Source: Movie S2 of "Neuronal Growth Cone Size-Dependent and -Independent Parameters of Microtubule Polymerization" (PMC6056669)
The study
The authors culture dorsal root ganglion neurons from adult mice, wild-type or lacking the microtubule-associated protein MAP1B, on poly-lysine and laminin. They track growing microtubule ends and measure growth cone shape and displacement.

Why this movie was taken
It shows the raw imaging and the automated segmentation for one wild-type growth cone. Neurons carry a YFP-EB3 transgene; EB3 marks the plus ends of polymerizing microtubules, seen as bright "comets", and its cytoplasmic background is used to outline the growth cone. Top: raw YFP-EB3, spinning disc, 63x. Bottom: segmentation of the same growth cone: boundary dark blue, front cyan, midline magenta, centroid green x, comets outlined red with yellow ID numbers. One frame every 2 s, 33 frames, clock 0 to 64 s. Scale bar 10 µm.

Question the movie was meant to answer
Where do comets appear, how do they move and how long do they last within the growth cone, and how does its outline change?

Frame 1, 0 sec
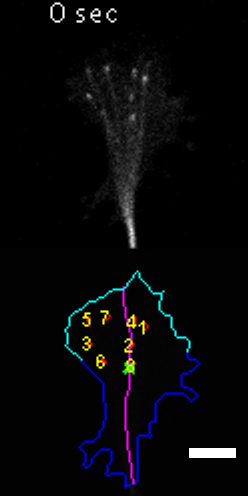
This growth cone is the motile tip of a regenerating-type axon from an adult mouse sensory neuron, crawling on laminin. Microtubules enter from the axon as a tight bundle and splay into the spread tip, whose thin margin is normally shaped by actin assembly, retrograde flow and adhesion. Their plus ends alternate between growth and shrinkage; EB3 binds the newly added, GTP-like lattice and falls off as it matures, so a YFP-EB3 comet marks an end only while it polymerizes. MAP1B, present in this wild-type cell, is known to keep microtubules dynamic, and the study asks how its loss alters that growth and the cone's advance.

At time zero the cone is broadly fanned, and its microtubule array is already polymerizing: the segmentation finds eight comets, all in the distal half, several only a few micrometres behind the leading edge. Faint tracks behind some of them converge on the axon, suggesting plus ends pointing outward, though direction needs later frames. The bright axon neck probably reflects thicker cytoplasm and weak EB3 binding along bundled microtubules, which could hide comets there. The margin is irregular, with small side protrusions near the neck; its dim, cytoplasm-based outline is least certain where the cone is thinnest.

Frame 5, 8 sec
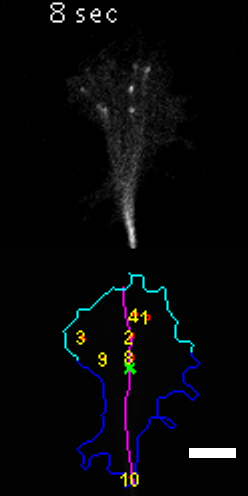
The microtubules grow outward from the axon, which confirms the direction suggested earlier. Comets 1, 2, 3 and 8 each advance about 1.5 to 2 µm in 8 s, or roughly 0.2 µm/s; comet 3 veers toward the flank while comet 2 keeps near the midline, so the array fans out as it polymerizes.

Growth also ends near the margin. Comets 7 and 5, far forward on one flank, barely advance and then fade, 7 by 6 s and 5 by 8 s. Their plus ends have probably paused or undergone catastrophe, perhaps against retrograde actin flow, although drift out of focus would look similar. Meanwhile comet 9 appears behind comet 6 at 2 s, brightens, and advances about 1.7 µm in 6 s (nearly 0.3 µm/s), so it is a newly started or rescued end and the fastest so far. Comet 6 probably persists beside it, since two spots remain at 8 s under one label. Comet 10, in the bright neck, is doubtful.

The cone itself stays put: the notch in the front at 2 to 4 s is gone by 6 s, likely thresholding of thin cytoplasm.

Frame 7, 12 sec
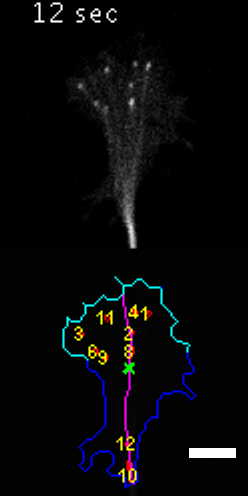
Microtubule growth continues outward, but plus ends within one array now differ sharply. Comet 8 brightens, lengthens and runs about 1.7 µm in 4 s, a little over 0.4 µm/s and the fastest growth so far, closing on the dimming comet 2 ahead of it on nearly the same path; faster growth probably leaves a longer EB3-binding cap, though two overlapping ends could look similar. Comets 1, 2, 3 and 6 each advance roughly 0.7 to 0.9 µm, near the earlier 0.2 µm/s, while comet 4, near the front, makes about half that.

A new comet, 11, appears at 10 s well forward in the cone and then advances. It starts about 0.7 µm behind the place where comet 7 faded a few seconds before, so it is probably the same microtubule resuming growth after a pause or slight shortening, though entry of another end into focus is possible. Comet 6 did persist beside comet 9, which dims and barely moves and may be stalling. Detections 10 and 12 lack clear spots in the bright neck.

The cone shows no net advance; its shifting outline is within frame-to-frame flicker, so microtubules are polymerizing without immediate forward movement of the margin.

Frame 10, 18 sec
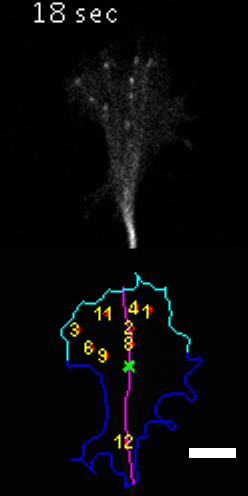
Microtubule growth continues outward, but several ends are slowing without yet stopping. Comet 8's fast run ends by 14 s: it then makes only about 0.4 µm in 4 s as it dims, while comet 2 ahead keeps to about 0.2 µm/s, so the two remain separate. Over 6 s comets 1, 4 and 11 near the margin advance only about 0.8 to 1 µm, or about 0.15 µm/s. Comet 4 first brightens at 14 to 16 s and then fades with comet 1 by 18 s. A smaller EB3-binding cap as polymerization slows could explain the fading, perhaps where the ends meet retrograde actin flow, though focus shifts could also dim them. Comets 6 and 3 still make about 0.2 µm/s toward the flank. Comet 9 creeps about 0.3 to 0.5 µm, so it is slow rather than finished.

A faint spot appears at 18 s behind comet 8, near the cone's centre, undetected by the segmentation. Another flickers about 5 µm further back at 16 s, too far for one polymerizing end, so these are probably separate events, if both are real.

Detection 10 is lost by 16 s with no spot visibly ending. The cone still does not advance.

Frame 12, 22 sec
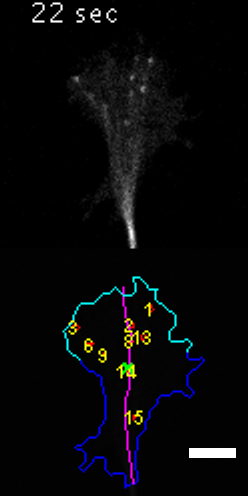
Polymerization is now turning over near the front, with some ends losing their EB3 caps while others regain them. Comet 11 dims at 20 s and is gone by 22 s, without reaching the margin. Comet 4 drops out of the segmentation at 20 s but leaves a faint, nearly stationary spot. Both ends probably paused or underwent catastrophe, though EB3 loss alone cannot distinguish these.

Comet 1 brightens again as it creeps forward, so its dimming at 18 s was not a terminal slowdown; cap fluctuation or focus could explain it. Comet 3 also brightens near the flank margin, while comets 2 and 8 dim yet still advance roughly 0.6 µm in 4 s. Comets 6 and 9 fade into a faint streak, probably weak EB3 along a microtubule or bundle.

Comet 13 appears abruptly at 22 s beside the midline, probably by local rescue or entry into focus. The central spot seen at 18 s reappears almost in place as comet 14, so it may be a slow end. The weaker spot behind it shows again at 20 s, about 0.9 µm ahead of its place at 16 s, so it may be a second slowly growing end. Detection 15 lacks a clear spot. The cone makes no net advance.

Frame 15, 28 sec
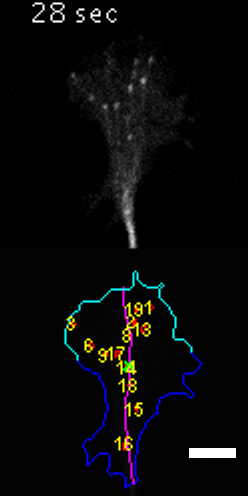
Microtubule growth now renews behind the front while several older ends slow. Comet 13 is the fastest, advancing about 1.7 µm in 6 s (nearly 0.3 µm/s), so the spot that appeared at 22 s was a genuinely growing end. Comet 8 moves about 1.3 µm and brightens again, gaining slightly on comet 2, which makes about 1 µm but dims after 24 s. Comet 1 creeps only about 0.5 µm. Comet 3 reaches closer to the flank margin but fades after 24 s, probably as its EB3 cap shrinks.

Along the streak left by comets 6 and 9, distinct spots return at almost the same positions, one by 26 s and both by 28 s. Paused ends may have resumed growth, or later microtubules may be following the same path under reused numbers. Comet 17 emerges beside them at 26 s and advances. Comet 18 appears about 4 µm behind the fading comet 14, too far to be the same end, but about 1.1 µm ahead of the faint spot seen there at 20 s, so it is probably that slow end regaining its cap. Comet 19 lies near comet 4's faint remnant, perhaps a rescue.

Neck detections 15 and 16 shift inconsistently and remain doubtful. The cone shows no net advance.

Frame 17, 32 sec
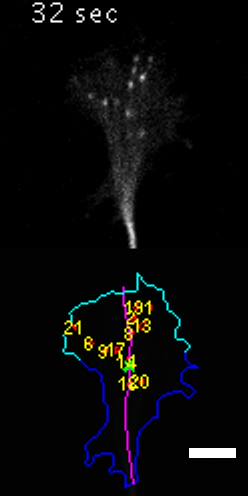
Microtubules in the centre of the cone are renewing their growth as a long-lived end at the flank winds down. Comet 14, nearly lost at 28 s, brightens and moves forward roughly 1.1 µm in 4 s, consistent with a slow end regaining its EB3 cap. Comet 20 appears nearby at 30 s and has barely moved, while comet 18 dims as it creeps forward about half a micrometre.

Comet 9 advances about 0.9 µm, mostly after 30 s, which favours real polymerization resuming on its streak; comet 17 also advances but fades. Comet 2 brightens and now keeps pace with comet 8, so its earlier dimming was temporary. Comet 13 slows to under 0.2 µm/s, and comet 1 is almost stationary near the front.

Comet 3 collapses to a faint remnant by 30 s that lies about 0.7 µm back toward the axon; comet 21 sits on it, so it is probably the same end, weakly capped after pausing or shortening a little. Neck detections 15 and 16 vanish without a visible ending. The margin shows no net advance.

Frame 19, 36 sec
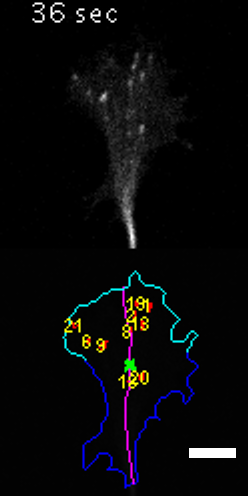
Microtubule growth is strongest toward the near flank and the cone's centre, while ends at the front are unequal. Comet 20, almost stationary until 32 s, now brightens and advances about 1.2 µm in 4 s, becoming one of the fastest ends. Comet 9 makes similar progress and ends up brighter and elongated, either with a longer EB3-binding cap or with a second end overlapping it. Comet 6, ahead of it, gains about 0.9 µm, so it too is growing again. Comet 17 vanishes by 34 s, too far away to have simply merged with comet 9 at the usual speed.

Comet 21 brightens almost in place at the flank margin, so the remnant of comet 3 was probably a paused end regaining its cap, though a later arrival is possible. Comet 14 fades with little further advance, making its revival brief.

Near the front, comets 19 and 2 keep growing at about 0.2 µm/s, in file with a slower comet 8, probably along neighbouring microtubules in one bundle. Comet 13 stalls and dims after 34 s, and comet 1 only creeps. The new side notch in the outline lies in thin cytoplasm, and the cone does not advance.

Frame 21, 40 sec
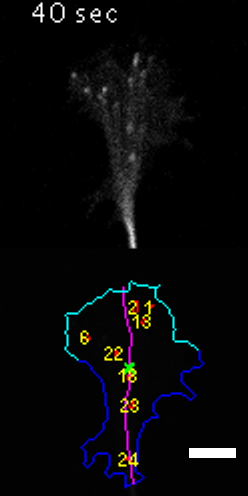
Microtubule growth is being replenished from the axon side while older ends at the front wind down. Comet 18, dim and nearly stationary earlier, brightens and advances about 1.3 µm in 4 s, fastest after 38 s. A new comet, probably number 23, appears at 38 s near the base of the fan, then brightens and moves forward. It is probably a plus end emerging from the proximal bundle, where weaker contrast may have hidden it. Comet 22 emerges between the flank and the midline, about 0.6 µm behind where comet 17 vanished, so it may be that microtubule resuming growth.

Comet 20 dims at 38 s and is only a trace by 40 s, slightly nearer the axon, so its fast growth has stopped well inside the cone; whether it paused or began to shorten cannot be told.

Comet 9 resolves into two spots, which favours overlapping ends over one lengthened cap. Comet 2 catches comet 19 near the front, forming one elongated signal, while comet 1 fades. Comets 8, 9 and 21 remain visible despite losing their labels, so these losses are not growth endings. Detection 24 lacks a clear spot. The side notch fills in, and the cone makes no net advance.

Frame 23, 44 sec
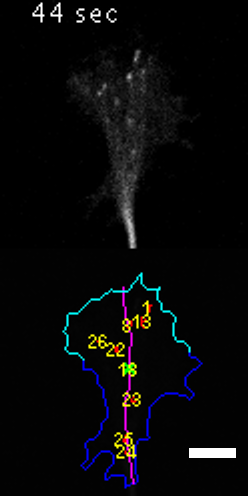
EB3 caps at the flank margin fade while microtubule growth persists deeper in the cone. Comet 21 dims at 42 s and is almost lost by 44 s after hardly advancing, so it was probably a paused end. Comet 6 behaves differently: it gained about 0.4 µm more by 42 s, at the end of a steady advance, and then drops abruptly to a trace at 44 s, as if a growing end had stopped or briefly lost its cap. Because the two fade almost together, a local loss of focus is also possible.

Just inward, the two ends beside them (the pair seen earlier at comet 9, one now relabelled 26) still advance about 0.7 to 1 µm in 4 s. Comet 22 moves about 0.5 µm, a real growing end. Comet 8 brightens near the midline and gains about 0.7 µm. Comets 18 and 23 make most of their roughly 1.3 µm by 42 s, then slow and dim.

At the front, the merged signal of comets 2 and 19 separates into two spots, still advancing although its label is lost. The outline gains a point just ahead at 44 s, too brief to count as protrusion. Neck detections 24 and 25 remain doubtful.

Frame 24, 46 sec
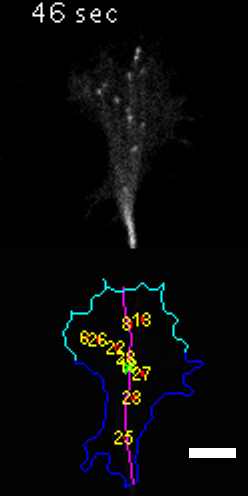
Microtubule growth renews through the middle of the cone and near the front. Comets 18 and 23, which had slowed and dimmed, brighten and each advance about 0.7 µm in 2 s, and comet 22 about 0.5 µm, so that slowing was a fluctuation rather than the end of growth. Two more spots brighten close to places where earlier comets had faded: comet 27 lies about 0.6 µm ahead of a faint spot left near comet 20's track at 42 s, and the spot just ahead of comet 18 (probably 28) lies within about half a micrometre of where comet 14 was last distinct. They are probably paused or slow ends regaining their EB3 caps, although because many spots sharpen together, a slight focus change could contribute.

Toward the front, the unlabelled pair brightens strongly and moves on at about 0.2 µm/s, comet 8 dims with little advance, comet 13 barely moves, and comet 1 is lost. Comet 6 is detected again near the flank margin, very weakly, so its fading at 44 s may not have been a terminal event.

The point in the front flattens within 2 s, confirming it was not protrusion, and the cone makes no net advance.

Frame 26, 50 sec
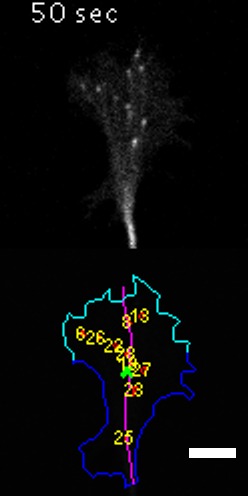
Microtubule growth now runs strongest through the base and middle of the cone. Comet 23 brightens and advances about 1.5 µm in 4 s, nearly 0.4 µm/s and close to comet 8's early run, so polymerization still feeds outward from the axon side. Comet 27 also brightens and moves about 0.5 µm, which supports a genuine growing end over a momentary focus change. Comets 18 and 28 advance in file at about 0.2 µm/s, but 18 dims; comet 22 fades after 48 s.

Farther forward, ends revive briefly or unequally. Comet 8 brightens and moves at 48 s, then dims, whereas comet 13 sharpens as it gains about 0.7 µm. Comet 6 is distinct again at the flank margin, about 0.7 µm ahead of where it dimmed, which fits the same end growing on slowly, though a later arrival is possible; the spot just ahead of comet 26 is lost.

The leading pair dims without advancing, perhaps pausing as its EB3 caps shrink. A point in the outline ahead of it at 48 to 50 s lies in very thin cytoplasm, so protrusion is not established.

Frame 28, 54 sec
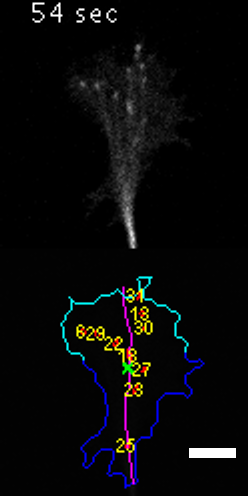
One plus end now polymerizes far forward, close to the front of the cone, while growth from the base falters. The leading comet, now labelled 31, brightens and moves about 1 µm in 4 s, so its dimming before 50 s was a pause or fluctuation. It probably continues comet 19, the leader of the earlier pair. The outline pinches in around it at 54 s, but 2 s before it lay about 4 to 5 µm ahead, so contact with the true edge is not shown, and the cone makes no net advance.

Comet 23, the fastest at 50 s, dims by 52 s and is weak and stationary at 54 s, as is comet 27. Both probably paused with a reduced EB3 cap well inside the cone, though focus loss is possible.

Between these zones, comet 22 brightens and gains roughly 0.5 µm. Comets 18 and 28 brighten at 52 s, then blend into one elongated signal. Comet 29 flashes up at 52 s almost where the spot ahead of comet 26 was lost, but by 54 s its number probably sits on 26, which itself has gained about 0.8 µm. Comet 30 appears faintly behind comet 13, perhaps a rescued end.

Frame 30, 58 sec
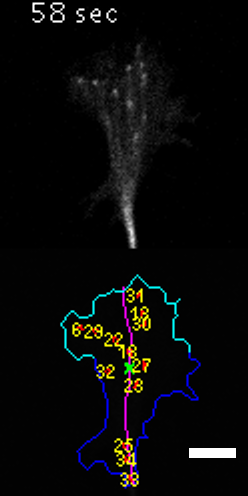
Microtubule growth stops in the foremost part of the cone and revives behind it. Comet 31 holds its position at 56 s and is only a faint streak by 58 s, so this leading end has probably paused or undergone catastrophe after losing its EB3 cap. The margin ahead makes no net advance. Comet 13, just behind, moves less than half a micrometre, whereas comet 30 brightens and gains about 0.8 µm, making it a genuinely growing end. Comet 8, now unlabelled, still creeps forward about 0.6 µm beside the midline.

Comets 23 and 27 move forward again by about 0.7 µm each, so their dimming at 54 s was probably a temporary loss of cap or focus. At the flank, comet 6 and the neighbouring end now numbered 29 move outward together by about 0.8 to 0.9 µm, at the usual 0.2 µm/s. Comet 22 dims at 56 s but keeps growing.

Comet 32 jumps about 3 µm in 2 s, too far for one end, and neck detections 25, 33 and 34 lack clear spots.

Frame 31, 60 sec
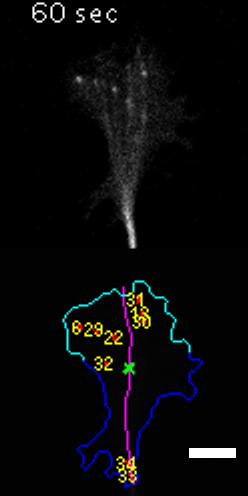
Many EB3 caps weaken at once in this 2 s step, both near the base and toward the front, while a few ends stay bright. The proximal comet 23 fades almost to background, comet 8 dims near the midline, and comet 18 loses its label but leaves a streak that still edges forward. Comet 27 also loses its label, yet its spot is nearly as bright as before, so that loss is not an ending. Ends dimming together could be pausing, but these same comets have faded and returned before, so a slight focus change is equally plausible and catastrophe cannot be concluded.

Toward the flank, comet 22 still polymerizes, gaining about 0.5 µm, whereas comet 6 brightens and moves a similar distance or a little less, and comet 29 dims almost in place. Comet 30 brightens and makes about 0.6 µm, a fast step of about 0.3 µm/s, closing on the stationary, dimming comet 13. Comet 31 remains a weak streak with no growth; its detection slips back nearly 1 µm, too fast for actin flow of a few µm/min, as measured in human neurons (PMC9917429), so it is probably a brightness shift along the streak or shortening.

Comet 32 jumps about 1.5 µm again, so it remains doubtful. The notch between flank and front fills in as thin cytoplasm crosses threshold, and the cone makes no net advance.

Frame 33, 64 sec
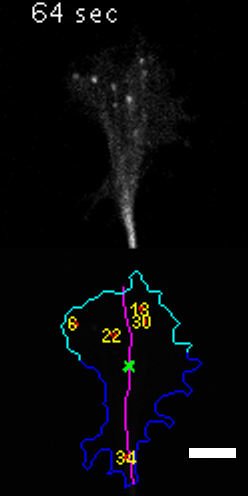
Several microtubule ends resume or renew growth after the dimming at 60 s, so that loss was mostly temporary. Comet 18's unlabelled streak sharpens into a bright spot by 64 s, only about 0.5 µm ahead. Comet 23, almost lost at 60 s, flashes back brightly at 62 s about 0.8 µm ahead of its place at 58 s, then dims again, so this basal end too is still growing. A bright spot also returns almost where comet 29 faded, probably that end regaining its EB3 cap, although refocusing or a later arrival is possible. Comet 13, stalled at 60 s, brightens and gains about 0.9 µm, while comet 30 peaks at 62 s and then dims behind it without further advance.

At the flank, comet 6 advances roughly 0.7 to 0.9 µm toward the margin, almost to where comet 3 stopped earlier, but dims, and comet 22 gains about 0.6 µm. A faint spot follows behind 22. Comet 31 is lost by 62 s, probably ending its growth near the front.

The outline extends a point beyond it, no farther than at time zero, so protrusion is not established. Over 64 s, microtubule ends repeatedly pause and regrow while the cone makes no clear net advance.

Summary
The growth cone is the motile tip of a sensory axon. Its microtubules splay from a tight axonal bundle into thin cytoplasm, and YFP-EB3 marks their plus ends only while they polymerize. At 0 s eight ends were detected, all in the distal half. They grew outward, typically at 0.15 to 0.2 µm/s and briefly near 0.4 µm/s (comet 8, 8 to 14 s; comet 23, 46 to 50 s), some along the midline and others veering toward one flank.

Growth turned over throughout. Comets 7 and 5 faded by 6 and 8 s, and comet 11 lasted from 10 to about 20 s. Comet 13, first seen at 22 s, grew fast, stalled and resumed until 64 s. From 38 s comet 23 supplied growth from the base. Comet 31 came close to the front at about 54 s and was lost by 62 s. Many ends dimmed and returned within about 1 µm, probably pausing and regaining their EB3 caps. The cone made no clear net advance.

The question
The movie answers it partly. Comets appear mainly in the central and distal cone (0, 22 s), with some nearer the base (40, 50 s); comets in the bright neck may be hidden. They move outward, slowing or stalling most often near the front and flank. Visible runs last from under 10 s to nearly a minute (comets 2 and 8), but many are cut off by the movie's start or end, and label losses and reused numbers make automated lifetimes unreliable. Fading alone cannot separate pause, catastrophe and defocus. The outline fluctuates by several micrometres, especially in points and notches of thin cytoplasm, without sustained protrusion (compare 0 and 64 s). One minute is too short to judge advance: an extending cone in the same study's Movie S3 moves about 5 µm in 10 min, or only about 0.5 µm in 64 s. One wild-type cone says nothing about MAP1B's role.

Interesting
First, the cone's two sides differ: comets repeatedly reach one flank, while the opposite lobe contains cytoplasm but never shows a clear comet. Microtubules may be excluded there, or stable and non-growing, perhaps biasing later turning. I am fairly sure of the asymmetry, not its cause. Label tubulin and actin together and follow turning for many minutes.

Second, comets reuse tracks. Comet 6 follows comet 3's line to the flank margin and ends almost where 3 stopped about 40 s earlier, and comets 2 and 8 share the midline before 2 turns onto the line of 4 and 19. Comets 9, 26 and 22 instead fan out between flank and midline. Growing ends may follow existing microtubules or actin bundles; confidence is moderate. Image tubulin with EB3, and perturb actin bundles.

Third, new comets often start where an earlier one faded: 11 after 7, 19 after 4, 21 after 3, 22 after 17, 28 after 14. Most restart about 0.6 to 0.8 µm behind that place, 4 to 8 s later. This suggests that many ends pause or shorten only slightly before regrowing, rather than collapsing into the axon, though a second microtubule on the same track could look alike. Comet brightness across the whole cone did not rise and fall together more than chance would give, so focus changes alone are unlikely to explain it, but they are not excluded. A microtubule label with fast z-stacks would decide.

